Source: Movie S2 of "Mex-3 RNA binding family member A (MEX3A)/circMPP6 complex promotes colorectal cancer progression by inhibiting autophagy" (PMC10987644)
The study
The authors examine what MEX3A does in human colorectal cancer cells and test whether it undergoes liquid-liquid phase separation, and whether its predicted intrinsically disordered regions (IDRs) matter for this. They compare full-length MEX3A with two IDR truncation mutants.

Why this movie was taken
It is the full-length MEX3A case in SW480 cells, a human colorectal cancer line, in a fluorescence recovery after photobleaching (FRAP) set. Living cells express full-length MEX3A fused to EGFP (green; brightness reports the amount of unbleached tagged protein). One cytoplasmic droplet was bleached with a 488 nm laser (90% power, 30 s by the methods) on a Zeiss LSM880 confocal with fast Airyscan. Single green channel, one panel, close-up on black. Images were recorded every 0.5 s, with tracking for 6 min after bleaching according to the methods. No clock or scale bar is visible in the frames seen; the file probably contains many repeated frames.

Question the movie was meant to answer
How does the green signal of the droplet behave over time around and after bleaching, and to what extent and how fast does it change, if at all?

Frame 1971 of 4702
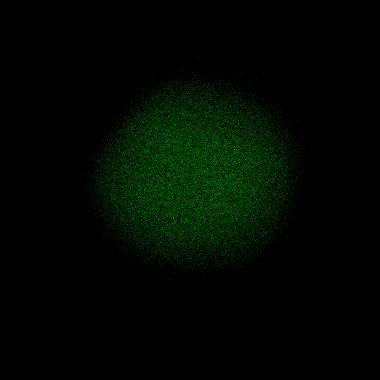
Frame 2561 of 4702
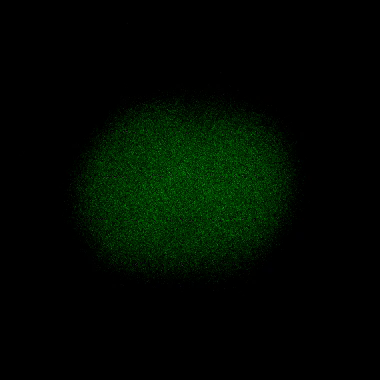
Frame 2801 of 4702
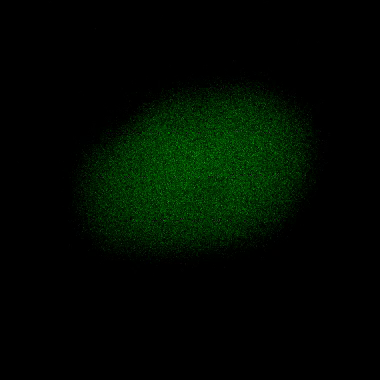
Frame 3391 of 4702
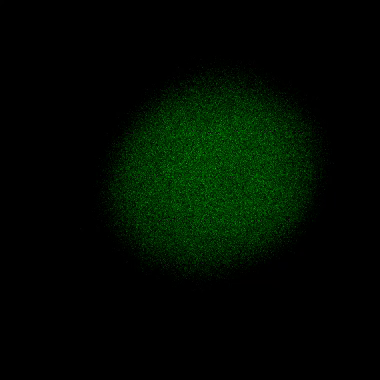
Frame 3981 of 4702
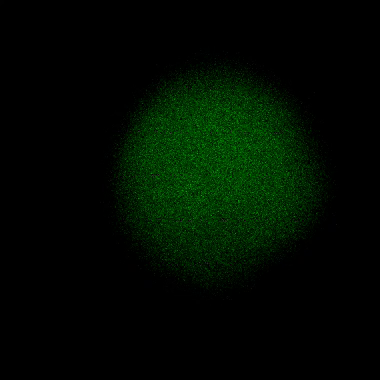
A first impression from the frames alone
The droplet lengthens at one end, then rounds by pulling in the opposite end, like an inchworm step. Seen: from about 2418 to 2821 the leading end (the one tilted up) advances by roughly 15% of the droplet diameter while the trailing end hardly moves. From about 2955 to 3492 the trailing end retracts by a similar or slightly larger amount while the leading end stays almost in place. These are rough readings from the contact sheets. The droplet ends nearly round and displaced toward the leading side. The notes treated stretch, rounding and drift separately. Inference: the leading pole may be pulled or attached (motor, filament, membrane contact) while the rear is held and then released, with surface tension or elasticity bringing the rear forward. A free drop stretched by symmetric shear and relaxing by surface tension should move both poles. Steady drift added to symmetric stretch and relaxation could mimic this by coincidence, so confidence is low to moderate.

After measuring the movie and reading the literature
Droplet drifts, tilts and rounds; no inchworm step
In this one droplet (1 of 1) the supposed inchworm advance was a shift and tilt in which both ends moved, and although it then did round up from one side, ordinary drift during rounding can produce that and no pulling or attachment was tested.

What could not be tested comes first. The field has no landmark outside the droplet, there is one optical section and one colour, and the event happened once in one droplet. Drift cannot be subtracted, tumbling cannot be excluded, and attachment or pulling was never tested.

The first reader described two strokes: the leading end reaches forward while the rear stays, then the rear is pulled in. The first stroke is not there. Between frames 2418 and 2821 the rear moves forward by 24-26 pixels on axes from 0 to 40 degrees, about 15% of the droplet's width, and the front by 26-42. The droplet shifts, tilts by about 17 degrees and narrows; its fitted length rises only from 193 to 203 pixels. Part of the stretch came earlier, when the opposite, left end moved outward. The front does outrun the rear on tilted axes, by up to 16 pixels, but how much depends on the outline threshold.

The second stroke is there. Between 2955 and 3492 the rear comes in by 28-34 pixels while the front stays within 2, on axes of 10-20 degrees and, at 12 degrees, at three thresholds. On other axes the front moves by up to 6 pixels.

Rounding alone would bring each end in by about 16 pixels. The droplet moved about 17 pixels meanwhile, enough to cancel the front's motion, and such shifts are ordinary in this recording. One-ended changes in this movie are no commoner than when length and position are decoupled (0.30 against 0.35, p = 0.73). They also occur in 4 of 4 other measurable movies, including one of the mutant lacking the disordered regions.

Several measurements go the other way. Drift is unsteady and reverses, so a straight-line fit is not an explanation. One-ended changes lean above chance in S1 (p = 0.13) and S3 (p = 0.10). In this movie the rear tends to follow the front along about 50 degrees (p = 0.10), and my lag test would catch repeated stepping only about two times in three. I have lowered drift with rounding to about 70% for these reasons.

The paper uses the movie for intensity recovery; Fig. 2f shows irregular DLD-1 droplets without comment. Fig. S3b, the SW480 panel, could not be opened. Microtubules are already known to correlate with elongated stress granules, live granules have nonspherical shapes, and P-bodies tether to the endoplasmic reticulum. What is left is one one-sided rounding event, cause untested. The two-stroke inchworm is not supported.

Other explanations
1. Leading face held or pulled, rear released (about 15%). For: leading edge within about 2 px for some 540 frames on the 10-20 deg axes; S2 shows a trailing-follows-leading lag skew, largest at 50 deg (0.30; null maximum median 0.20, p = 0.10), and at 50 deg the correlation at +40 samples is 0.38, between the drift control (0.16) and the synthetic inchworm (0.57). Against: not significant over 18 axes; the other movies give p = 0.30-0.93; the first stroke fails. The lag test detects repeated synthetic stepping with power of only 0.67 (threshold 0.45), so it cannot reject a single event.
2. Rotation of an uneven body or motion through focus (about 15% as main cause, likely contributor). For: tilt changes about 17 deg, outline notched at 2817, and the second stroke depends on axis. Against: area nearly steady. One optical section cannot exclude it.
3. Repeated frames or threshold artefact: rejected for the second stroke (three thresholds, frames keep changing); thresholding does affect how much lengthening is read in the first.

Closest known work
Nearest opened: PMC9106579 (passages): stress granules are often elongated, elongation matches elliptical gaps in the microtubule network, and adhesion can deform droplets. Same: anisotropic forces on a cytoplasmic condensate. Differs: the granule-network correlations come from fixed cells; no stepping in the passages read.
PMC10191439 (passages opened): live stress granules fluctuate, have nonspherical base shapes and are viscoelastic; no pole stepping in the passages read.
PMC10088059 (passages opened): P-bodies tethered to ER and divided at ER contacts; makes a held face plausible, but no inchworm motion in the passages read.
Seen in search only: PMC8514506 (shear relaxation in condensate fusion), PMC10275875 (vacuole-popping DNA droplet motility).
Left as new: at most one unexplained one-sided rounding event.

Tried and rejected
Axes 0-40 and 170 deg and the instantaneous axis; three thresholds; random-shuffle null (S2 0.31 against 0.33, S1 0.32/0.28, S3 0.33/0.21, S4 0.13/0.38, S5 0.43/0.38, S6 0.35/0.34), replaced by circular shifts; lag test with synthetic controls. My earlier draft misread lags in a check: the unit is a sample (8 file frames), the synthetic gave 0.57 at its true lag of 40 samples (0.63 is at 32), and its zero-lag peak came from shared drift. Those controls used S2's own midpoint, so they were rebuilt with independent drift and 200 runs. Steady linear drift as a full explanation was rejected. No landmark found at gain 30.

